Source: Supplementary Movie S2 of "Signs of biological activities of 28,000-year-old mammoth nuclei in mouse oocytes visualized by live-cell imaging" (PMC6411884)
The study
The authors pick nucleus-like structures out of muscle from a 28,000-year-old woolly mammoth found in Siberian permafrost, inject them into living mouse metaphase II oocytes (nuclear transfer) and follow them by live imaging. Nuclei from frozen post-mortem Asian elephant muscle are the control.

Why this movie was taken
It follows injected oocytes after chemical activation (strontium chloride and EGTA, with cytochalasin B), done about 3 h after nuclear transfer. The oocyte's own metaphase II chromosomes were not removed, so each oocyte holds both these and the injected nucleus. White is H2B-mCherry, a histone that marks chromatin, made from mRNA injected beforehand. Left panel: elephant; right panel: mammoth. The elephant panel is blank in the last frame. Spinning disk confocal, 51 planes 2 µm apart, a stack every 4–5 min. The clock reads h:min from the start of imaging, 00:00 to 07:32. No scale bar in the frames shown.

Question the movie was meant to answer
After activation, what happens to the injected nucleus and to the oocyte's own chromosomes, when, and do the mammoth and elephant nuclei behave alike?

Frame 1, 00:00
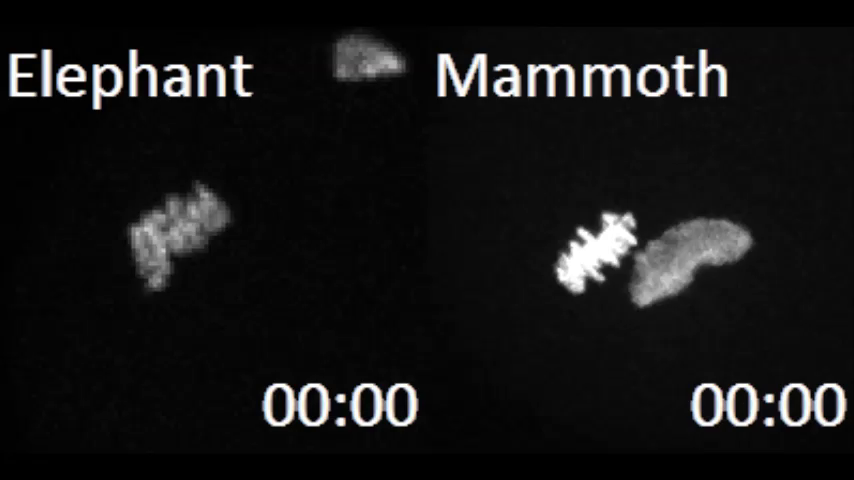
The system is a mouse egg carrying two sets of chromatin in one cytoplasm: its own metaphase II chromosomes and a nucleus from long-dead muscle. The egg is normally held in metaphase by Emi2, which restrains the APC/C and keeps CDK1–cyclin B high. Strontium triggers calcium rises that remove Emi2, so cyclin B and securin are destroyed, sister chromatids separate and pronuclei form. Cytochalasin B blocks actin-dependent polar body extrusion, so both chromatid sets should stay inside. The experiment asks whether old chromatin can follow these cues.

At the start, both eggs still look like metaphase II. Their condensed chromosomes form a toothed plate with projecting arms, straight in the mammoth-injected egg and bent in the elephant one, with no separated sets. The spindles that presumably hold them are unlabelled.

The injected mammoth nucleus is probably the larger, curved mass beside the plate; the elephant nucleus is probably the small wedge farther away. Both carry H2B-mCherry, so egg-made histone has reached them, by incorporation or looser binding, which need not mean the DNA is intact. Neither shows individual chromosomes, whereas fresh somatic nuclei placed in metaphase II cytoplasm usually condense into them. The difference in distance from the plate may just reflect the injection site.

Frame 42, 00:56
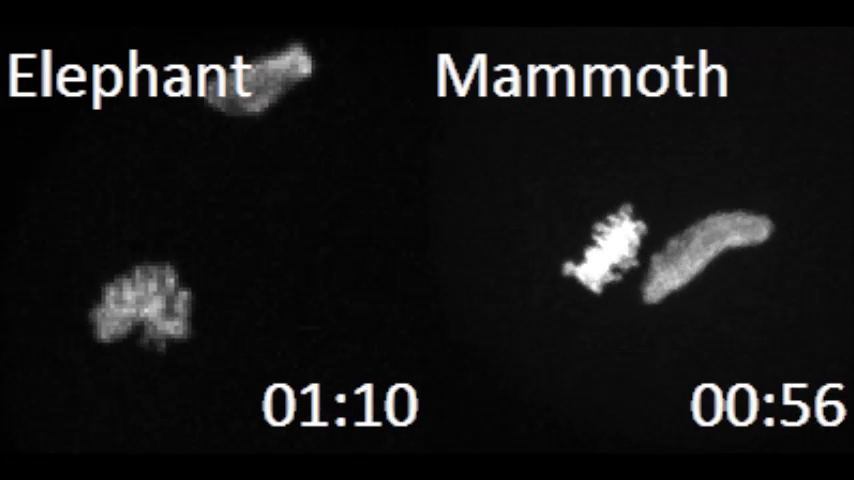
Both eggs still appear to be held in metaphase II about an hour into imaging (01:10 on the elephant clock, 00:56 on the mammoth one). Neither egg's own chromosomes have split into two sets, so sister chromatids are probably still held by cohesin, with too little securin and cyclin B destroyed for anaphase. Strontium-activated mouse eggs often begin anaphase within an hour or two, so this is not clearly a delay.

The mammoth egg's plate stays compact and only tilts slightly. The elephant egg's plate folds gradually into an arch, which could reflect a distorted spindle or a changing view. This plate and the elephant nucleus both shift while staying about equally far apart, so the egg may be turning.

The mammoth nucleus narrows early into a slender curved rod, and the elephant wedge elongates late. Compaction, cytoplasmic forces or rotation could cause this. Neither nucleus resolves into chromosomes or swells like a pronucleus.

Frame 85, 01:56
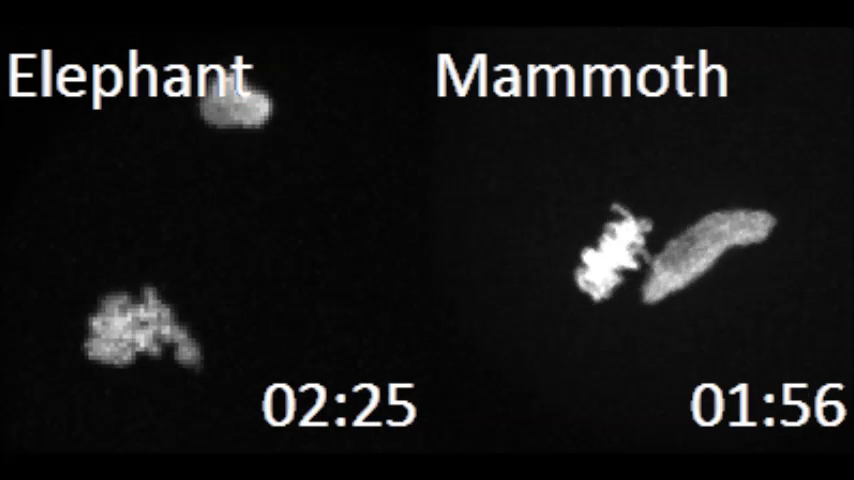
Neither egg has entered anaphase nearly two hours into imaging on the mammoth clock. The mammoth egg's chromosomes remain one compact plate, so sister chromatids are probably still joined and the spindle is still balancing tension across them. A thin chromosome arm keeps projecting at one end of the plate, and from about 01:48 another bridges the gap to the edge of the mammoth nucleus. Arms normally hang loose while centromeres stay aligned, so neither arm shows a chromosome being lost, and contact with the nucleus could be overlap in depth. The mammoth nucleus keeps its rod shape beside the plate, with no clear swelling.

The elephant egg's plate loses its arch. From about 02:00 on its clock, one side draws out into a tail that persists to 02:25. Some chromosomes may be leaving alignment on a distorted spindle, or a bent plate may be turning; two equal sets, as anaphase would give, are not visible.

The elephant nucleus shortens through changing outlines into a smooth oval. Its earlier elongation did not last, so it was probably tumbling, though real rounding is possible.

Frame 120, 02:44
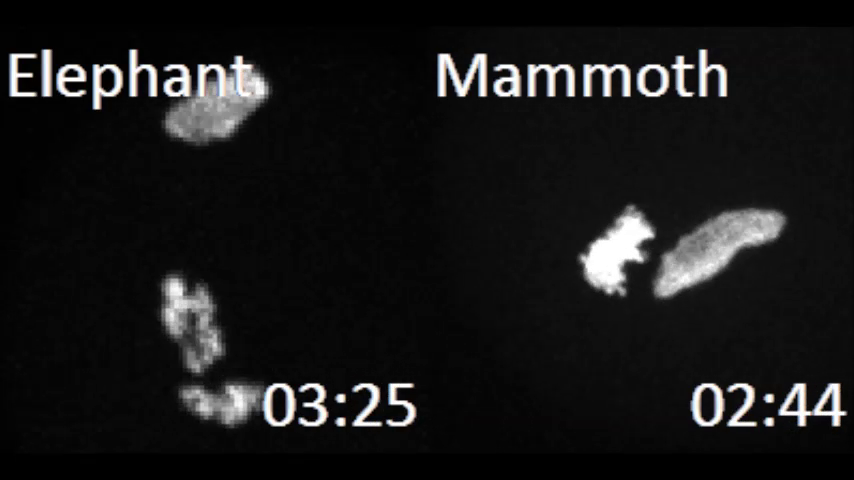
The elephant egg's own chromosomes now enter anaphase, so its cell-cycle machinery has responded to activation. The mass loosens and long arms splay out between 02:55 and 03:05 on its clock, gaps open by 03:15, and two groups stand apart by 03:25. Underneath, APC/C has probably destroyed enough securin and cyclin B to free separase, which cuts the cohesin joining sister chromatids. The group nearer the elephant nucleus is still a long, open mass, so the gap between the groups need not be where the sister sets part. The uneven, non-parallel groups suggest a distorted spindle or an oblique view; equal sharing cannot be judged, as the clock covers part of one.

The elephant nucleus stays one mass throughout, with no visible share in this division. It lengthens, shortens and broadens reversibly, which fits tumbling better than swelling.

The mammoth egg's plate stays unsplit. The arm reaching the mammoth nucleus persists until about 02:16 and then withdraws, and the arm at the plate's end shortens by 02:44, so any contact lasted about half an hour and left no visible link. This is not yet a lag: at 02:45 the elephant egg had not divided its chromosomes either.

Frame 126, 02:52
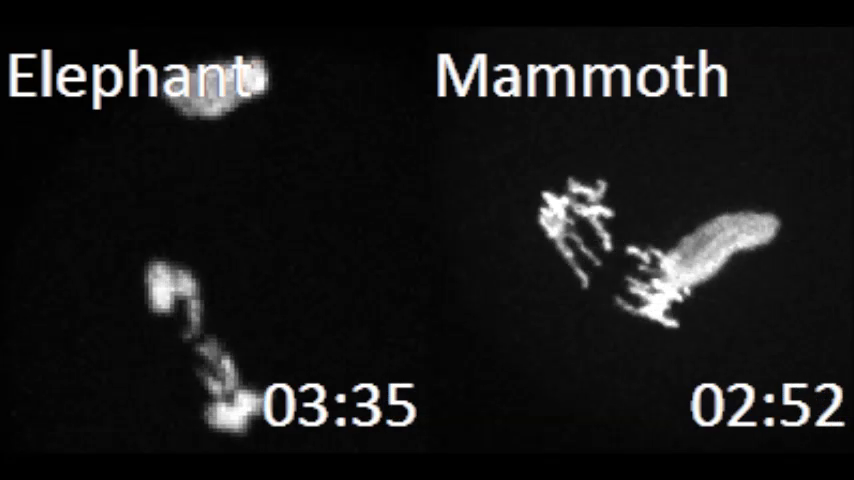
The mammoth egg's own chromosomes now enter anaphase. Within one stack, by 02:48, the plate opens into two facing rows, and by 02:52 they are clearly apart. This near-synchronous split fits separase cutting the remaining cohesin once APC/C has destroyed enough securin. Mouse centromeres sit near chromosome ends, so spindle pulling leaves long arms trailing inward, as seen in both sets.

One set travels to the near end of the mammoth nucleus and overlaps it. They may touch, or merely lie at different depths. The mammoth nucleus neither splits nor follows the chromosomes, so it shows no sign of functional spindle attachment.

The elephant egg's sets draw farther apart into compact ends with fainter strands between them, probably trailing arms or laggards. The long group seen at 03:25 opens in its middle, and by 03:35 most of its trailing strands reach toward the set farther from the elephant nucleus, so the sister sets part within it.

The mammoth egg begins anaphase at a similar imaging time, so no lag is evident.

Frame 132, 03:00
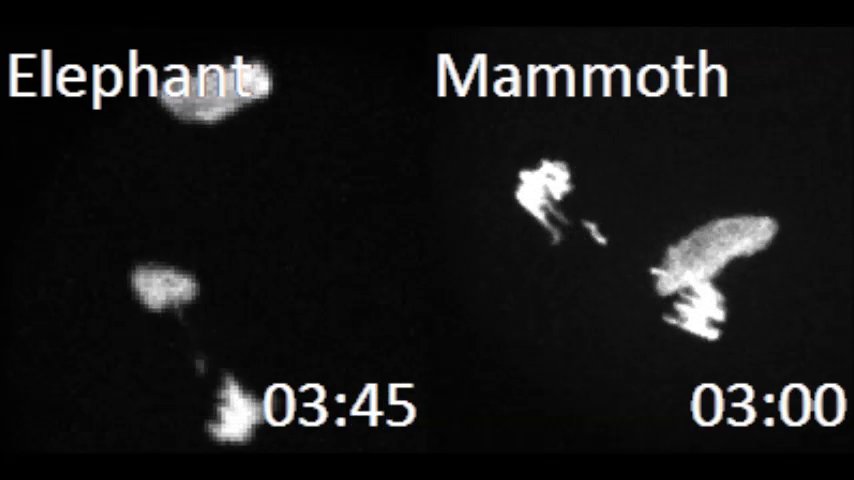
Both eggs are now in late anaphase: spindle forces keep drawing their own chromatid sets apart, and the chromatin shortens and compacts. In the mammoth egg the sets move quickly apart within eight minutes and most inward-trailing arms draw in. Two short pieces lag between the sets at 02:56. They may be late-separating sister chromatids, perhaps from faulty spindle attachment. By 03:00 one still lies free behind the far set, while the other appears to project from the mammoth nucleus's near end, in contact with it or merely overlapping.

The near set moves past that end and still overlaps it. The mammoth nucleus's near end looks blunter, possibly from chromatids lying across it, but its body stays an undivided curved rod.

The elephant egg's sets condense into a smooth oval and a brighter toothed mass, leaving only a faint thread and speck between them. Most strands I called arms or laggards were therefore probably arms. The elephant nucleus does not divide.

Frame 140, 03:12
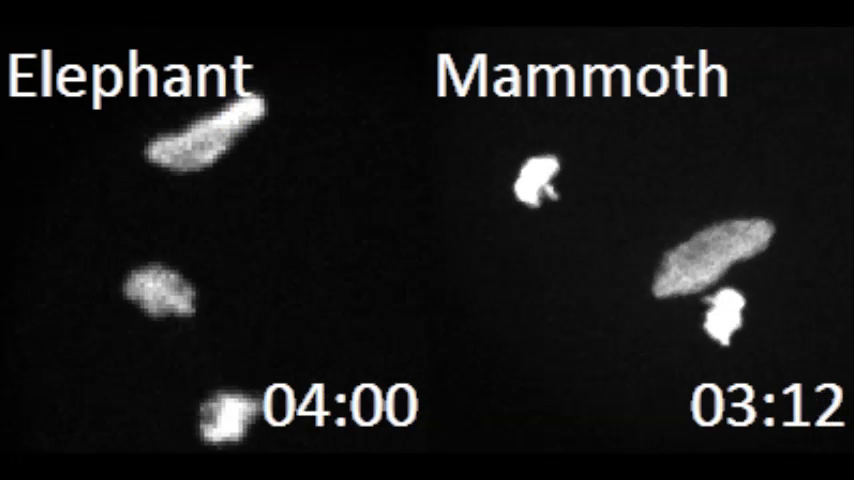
Both eggs now pass from late anaphase toward telophase. In the mammoth egg, each chromatid set gathers in its remaining arms and packs into a dense, bright clump while the sets move slightly farther apart. This late compaction, known from other dividing cells, brings chromosomes together so that one envelope can enclose them; falling CDK1 activity probably promotes it here. The piece lagging behind the far set joins it by 03:08 and is nearly absorbed by 03:12, so it was delayed but not visibly lost. The piece at the mammoth nucleus is gone by 03:04, probably drawn into the near set.

That set slides off the mammoth nucleus and ends beside it, at most touching. The nucleus's tapered end reappears, so its bluntness was probably overlap. It stays undivided, without pronuclear swelling.

The elephant egg's sets hardly separate further, and the thread and speck disappear, by retraction or fading. The elephant nucleus looks narrower with one dense end, perhaps through rotation, but still undivided.

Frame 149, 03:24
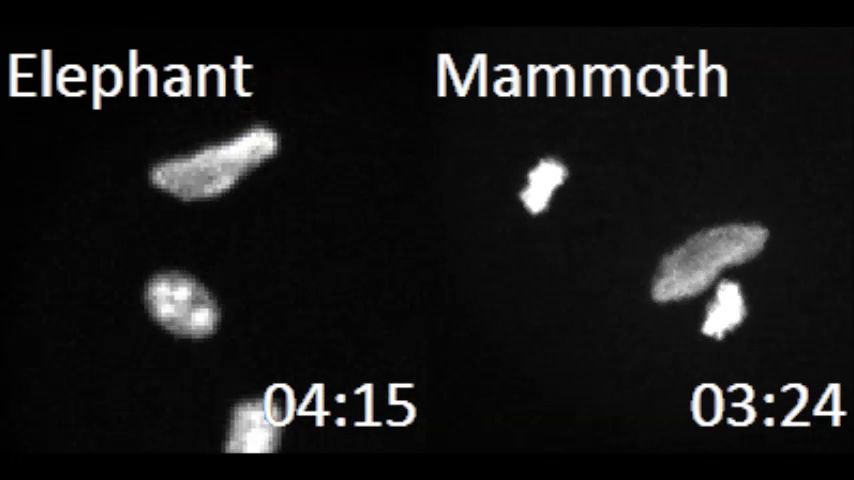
The elephant egg's own chromosomes now probably begin to unpack, moving from telophase toward pronuclei. By 04:10 on its clock the set nearer the elephant nucleus has a rounder outline, and at 04:15 several dense foci stand out in paler, slightly larger chromatin. The other set, partly hidden, also becomes paler and mottled. The foci could be chromocentres, clusters of pericentromeric heterochromatin, but several small nucleolus precursor bodies also form at the start of pronuclear formation in mouse eggs (PMC6101414) and could collect spare H2B-mCherry; their shape alone does not decide. Underneath, falling CDK1 activity probably lets phosphatases reverse mitotic phosphorylation and membranes assemble around the chromatin, but no envelope is labelled.

The elephant nucleus keeps its dense end and develops no comparable foci, so it is not visibly remodelling in step with these sets.

The mammoth egg's sets remain dense, and the far one absorbs its last projection. This is no lag: they are only about 36 minutes past anaphase, against roughly an hour in the elephant egg. The near set's tip now touches or overlaps the mammoth nucleus, which stays undivided and unswollen.

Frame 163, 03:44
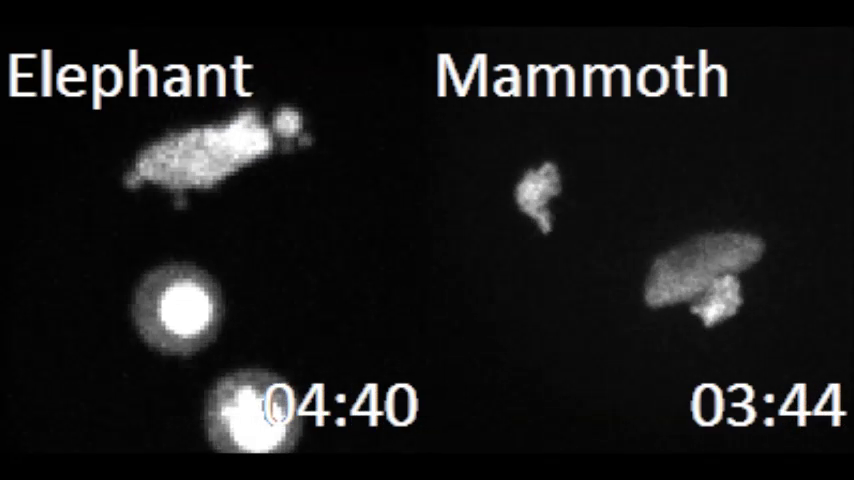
The elephant egg's own chromatin sets now form pronuclei. The set nearer the elephant nucleus rounds into a growing sphere by 04:25, as if newly sealed membranes are importing protein, and the partly hidden set follows. Its foci merge into two at 04:20 and one round, growing body by 04:25. Such droplet-like fusion fits nucleolus precursor bodies, which form small and then fuse in mouse zygotes (PMC6101414), here collecting spare H2B-mCherry. In another injected egg of this study, transmitted light shows a round body just where H2B saturates.

The elephant nucleus now responds too: from 04:20 a round bud grows and brightens at its dense end, smaller knobs emerge elsewhere, and the body broadens by about a third and holds more H2B-mCherry. The timing suggests the same pronucleus-forming activity is acting on it, although chromatin herniating through a damaged envelope, or a flat body turning, is possible; whether the buds contain DNA is unknown.

The mammoth egg's sets become ragged around 03:36, about 48 minutes after anaphase, and the far one extends a tail, but neither enlarges. They fade together with the mammoth nucleus, so the fading does not report unpacking. The near set overlaps or touches the mammoth nucleus, which appears slightly broader without budding. Its egg is still at an earlier stage, so this is not yet a difference between species.

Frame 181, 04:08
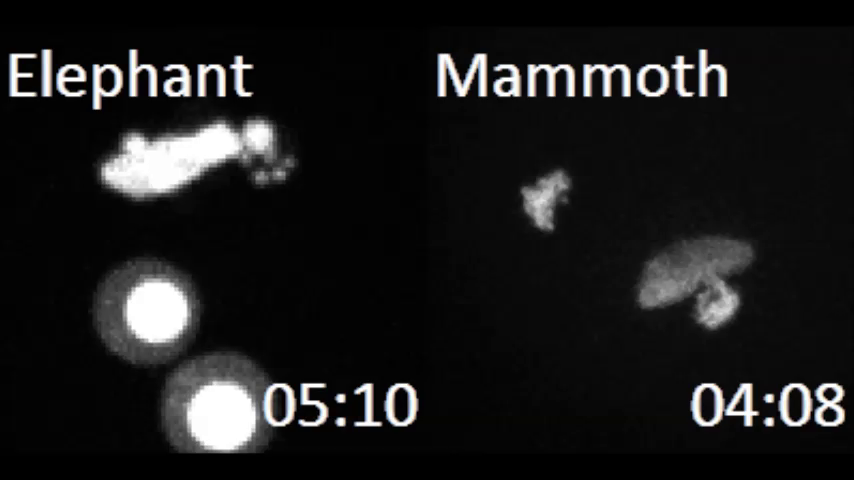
The elephant egg's pronuclei keep growing, probably by importing protein through sealed envelopes. Both spheres enlarge steadily, and by 04:45 on its clock the foci in the partly hidden one have fused into a single round body, which supports droplet-like coalescence.

The elephant nucleus keeps loading H2B-mCherry: saturation spreads from its dense end over nearly the whole body, although it no longer broadens and does not round up. Its far-end and underside knobs disappear by 05:00, while small knobs cluster beside the large bud and a second round bud rises from its flank by 05:10. Local blebbing from a weak envelope could explain this, but knobs may also be moving or rotating from view.

In the mammoth egg, the near set takes a small, ring-like shape with a paler interior, and a short projection now reaches or overlaps the mammoth nucleus. The outline is rough, with no fused round body, so this is probably a ring of still-condensed chromatin rather than a pronucleus. The far set stays ragged and no larger. About 80 minutes after anaphase, this egg is behind the elephant egg, which had a spherical pronucleus about an hour after its own anaphase. Other mammoth-injected eggs in this study take about 1 h 45 min to 2 h 30 min, so this interval is not unusual. The mammoth nucleus shows no budding or marked brightening.

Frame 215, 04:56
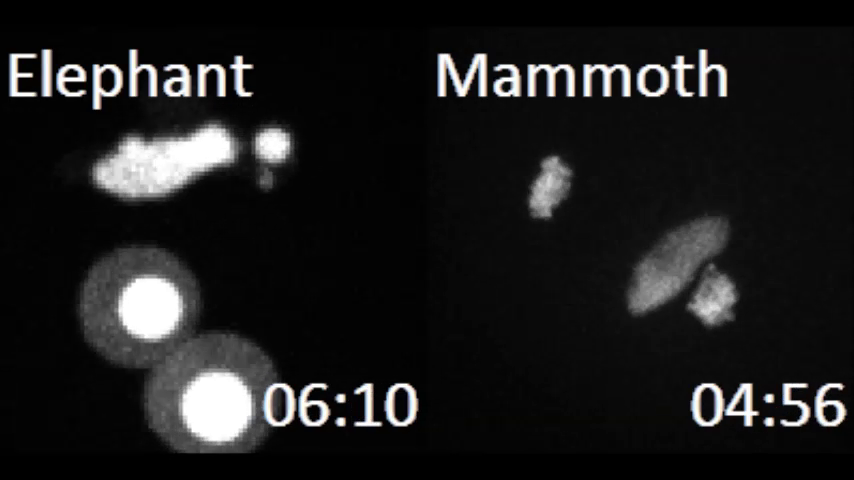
The two eggs are now clearly at different stages. The elephant egg's pronuclei keep growing, presumably by nuclear import, until they touch or overlap; the large round body inside each stays about the same size, so growth is now mainly in the surrounding nucleoplasm.

The elephant nucleus keeps its irregular body and carries two round buds. The flank bud stays joined to the body throughout. The large end bud, still joined by a neck at 05:20 on its clock, is separated by a darker gap from 05:50. The smaller knobs dwindle to one faint speck, perhaps by fusing with the bud, dispersing or leaving view. A weak envelope shedding a fragment would fit, but a thin link could remain.

The mammoth egg's own sets have not become spheres over two hours after anaphase. The near set's paler centre disappears by 04:40 and it turns ragged, while the far set shortens into a compact clump. In mouse eggs MAPK activity outlasts the fall in CDK1 activity and drops only around pronuclear formation (PMC4058113), so persisting MAPK could keep these sets condensed; recovering CDK1 activity is another possibility. A narrow gap now parts the near set from the mammoth nucleus, arguing against lasting attachment; that nucleus stays smooth and unbudded.

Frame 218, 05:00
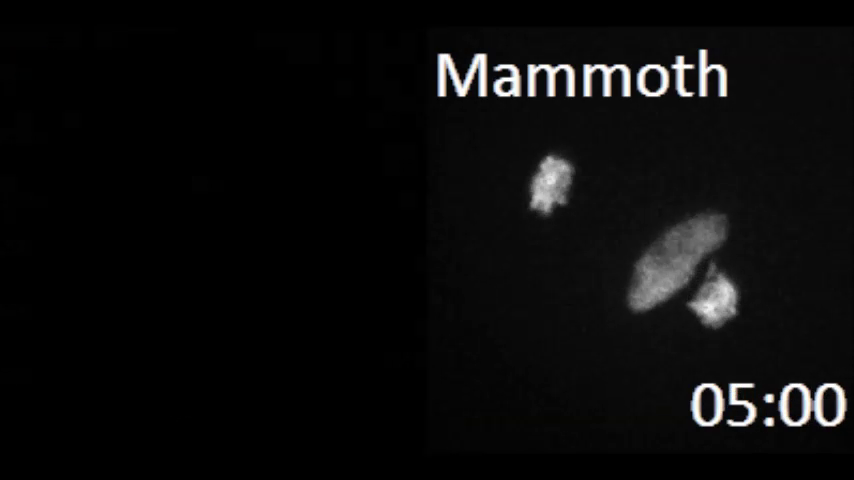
The mammoth egg did not visibly change stage in this four-minute step. About two hours and ten minutes after anaphase, its own two chromatid sets are still small, dense and ragged, with no smooth rim, swelling or round inner body, so they probably remain condensed rather than enclosed in working pronuclei. Another mammoth-injected egg in this study kept similarly ragged sets for about two and a half hours before pronuclei formed, so this wait alone does not show a failed exit from meiosis; a slow fall in MAPK activity, or CDK1 activity recovering after weak activation, could each produce it. The near set still points toward the mammoth nucleus across a narrow dark gap. That nucleus stays a smooth, undivided spindle shape, paler than the sets.

The elephant recording simply ends, so its blank panel does not mean chromatin was lost. It was last seen at 06:10 with two large pronuclei beside an irregular elephant nucleus, still elongated, with a flank bud and a separate-looking end bud; whether these buds persisted or the pronuclei later entered mitosis is unknown.

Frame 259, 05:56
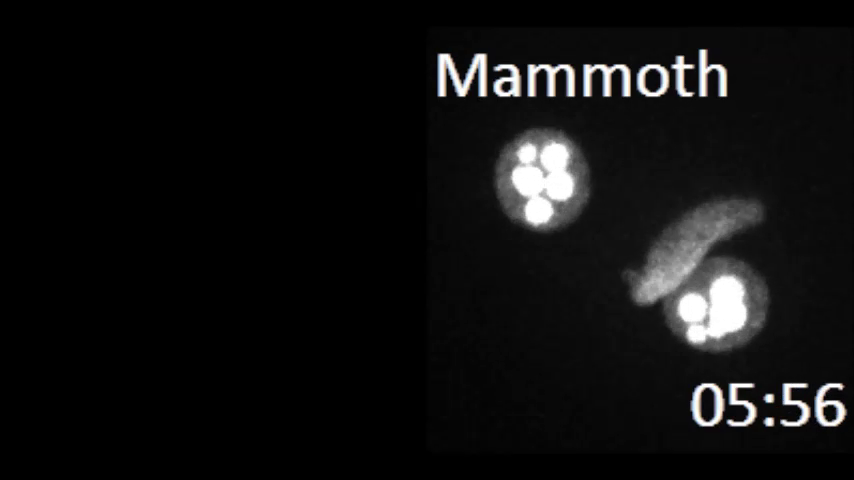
The mammoth egg's own chromatin finally becomes two pronuclei. Both sets draw in their projections by 05:16, swell together by 05:20 and are mottled spheres by 05:28, about 2 h 30 min after anaphase against roughly an hour in the elephant egg. Other mammoth-injected eggs in this study take about 1 h 45 min to 2 h 30 min, so this egg is at the slow end and the elephant egg is the quick one. The synchrony of the two sets points to a shared cytoplasmic switch, probably mitotic kinase activity, CDK1 or the longer-lasting MAPK, falling far enough for envelope assembly and import.

Several foci in each pronucleus become round, saturated bodies by 05:44 and keep growing, probably nucleolus precursor bodies gathering H2B-mCherry. In the near pronucleus some merge or overlap; the far one still holds about five, whereas the elephant egg's soon fused into one.

The mammoth nucleus stays elongated and unswollen, though more curved. H2B-mCherry is already about a third stronger along the side facing the near pronucleus while a dark gap still separates them, so overlap cannot explain it. Its adjacent end roughens by 05:44 and carries a small, faint bud from 05:48. The elephant nucleus also budded once pronuclei formed, so both may respond to this interphase state, although leakage through a weak envelope remains possible. The growing pronucleus now touches or overlaps the mammoth nucleus.

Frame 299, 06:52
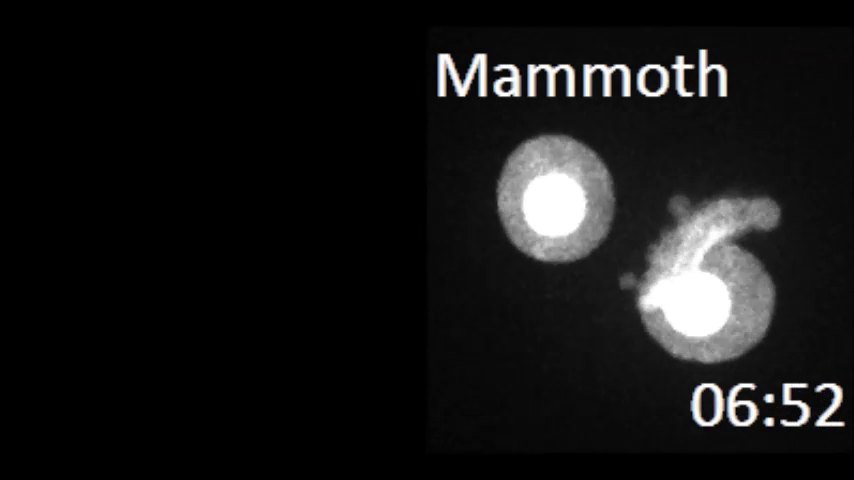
The mammoth egg's pronuclei now mature as the elephant egg's did. The several round bodies fuse into one, in the near pronucleus by 06:12 and the far one by 06:24, so the far pronucleus only took longer. This supports droplet-like nucleolus precursor bodies. Both pronuclei keep enlarging and their nucleoplasm gains H2B-mCherry, probably through continued import.

The mammoth nucleus responds more clearly. A second bud appears on its outer side by 06:12 and persists, its far tip becomes knob-like, and the first bud is almost detached by 06:52. H2B-mCherry rises along its whole length from about 05:56, with the outer side gaining about 40% by 06:52, in step with the pronuclear nucleoplasm, so the nucleus is probably taking up more histone from the same cytoplasm. The side facing the near pronucleus stays richest, about one and a half times the outer side, as does the adjacent end. That bias extends beyond the pronucleus's outline, so overlap cannot explain all of it; denser chromatin or easier access there is possible. The growing pronucleus increasingly overlaps that end, but fusion or entry of mammoth chromatin cannot be established from this view. The mammoth body stays elongated, so like the elephant nucleus it is altered only partially, without becoming a round pronucleus.

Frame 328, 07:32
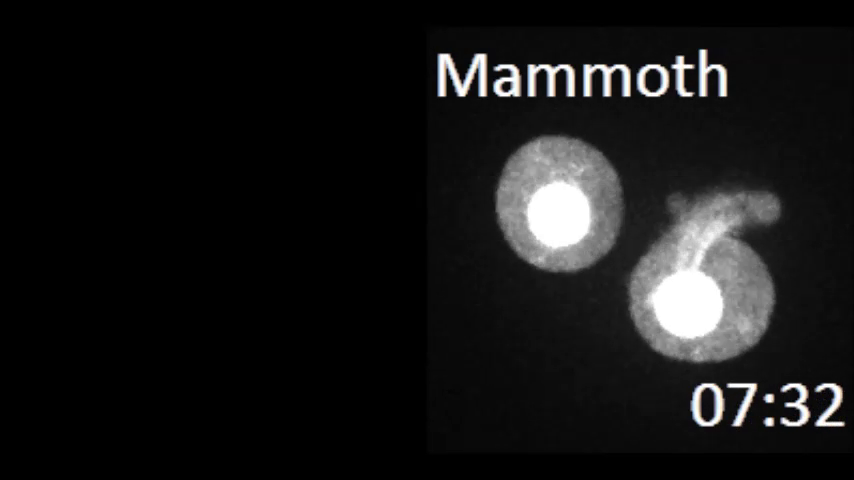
The mammoth egg's pronuclei keep growing without re-entering mitosis, presumably by continued import, while their single round bodies hardly enlarge. The near pronucleus expands outward over the mammoth nucleus's adjacent end, until their outer edges form one continuous contour by 07:24.

The H2B-mCherry-rich end of the mammoth nucleus shrinks to a small bump beside the round body, which also shifts toward it and may hide part. The bud there fades as the pronuclear edge reaches it and is gone by 07:32. The bright strip, far knob and fainter outer bud remain. Local decondensation or incorporation into the pronucleus could explain the losses, but overlap in depth could too; without an envelope marker, fusion is unproven.

In these two eggs, then, the egg's own chromosomes divided and formed pronuclei, later in the mammoth egg, whereas both injected nuclei took up histone and budded but never visibly divided or became whole pronuclei. One egg each cannot separate species from egg-to-egg variation.

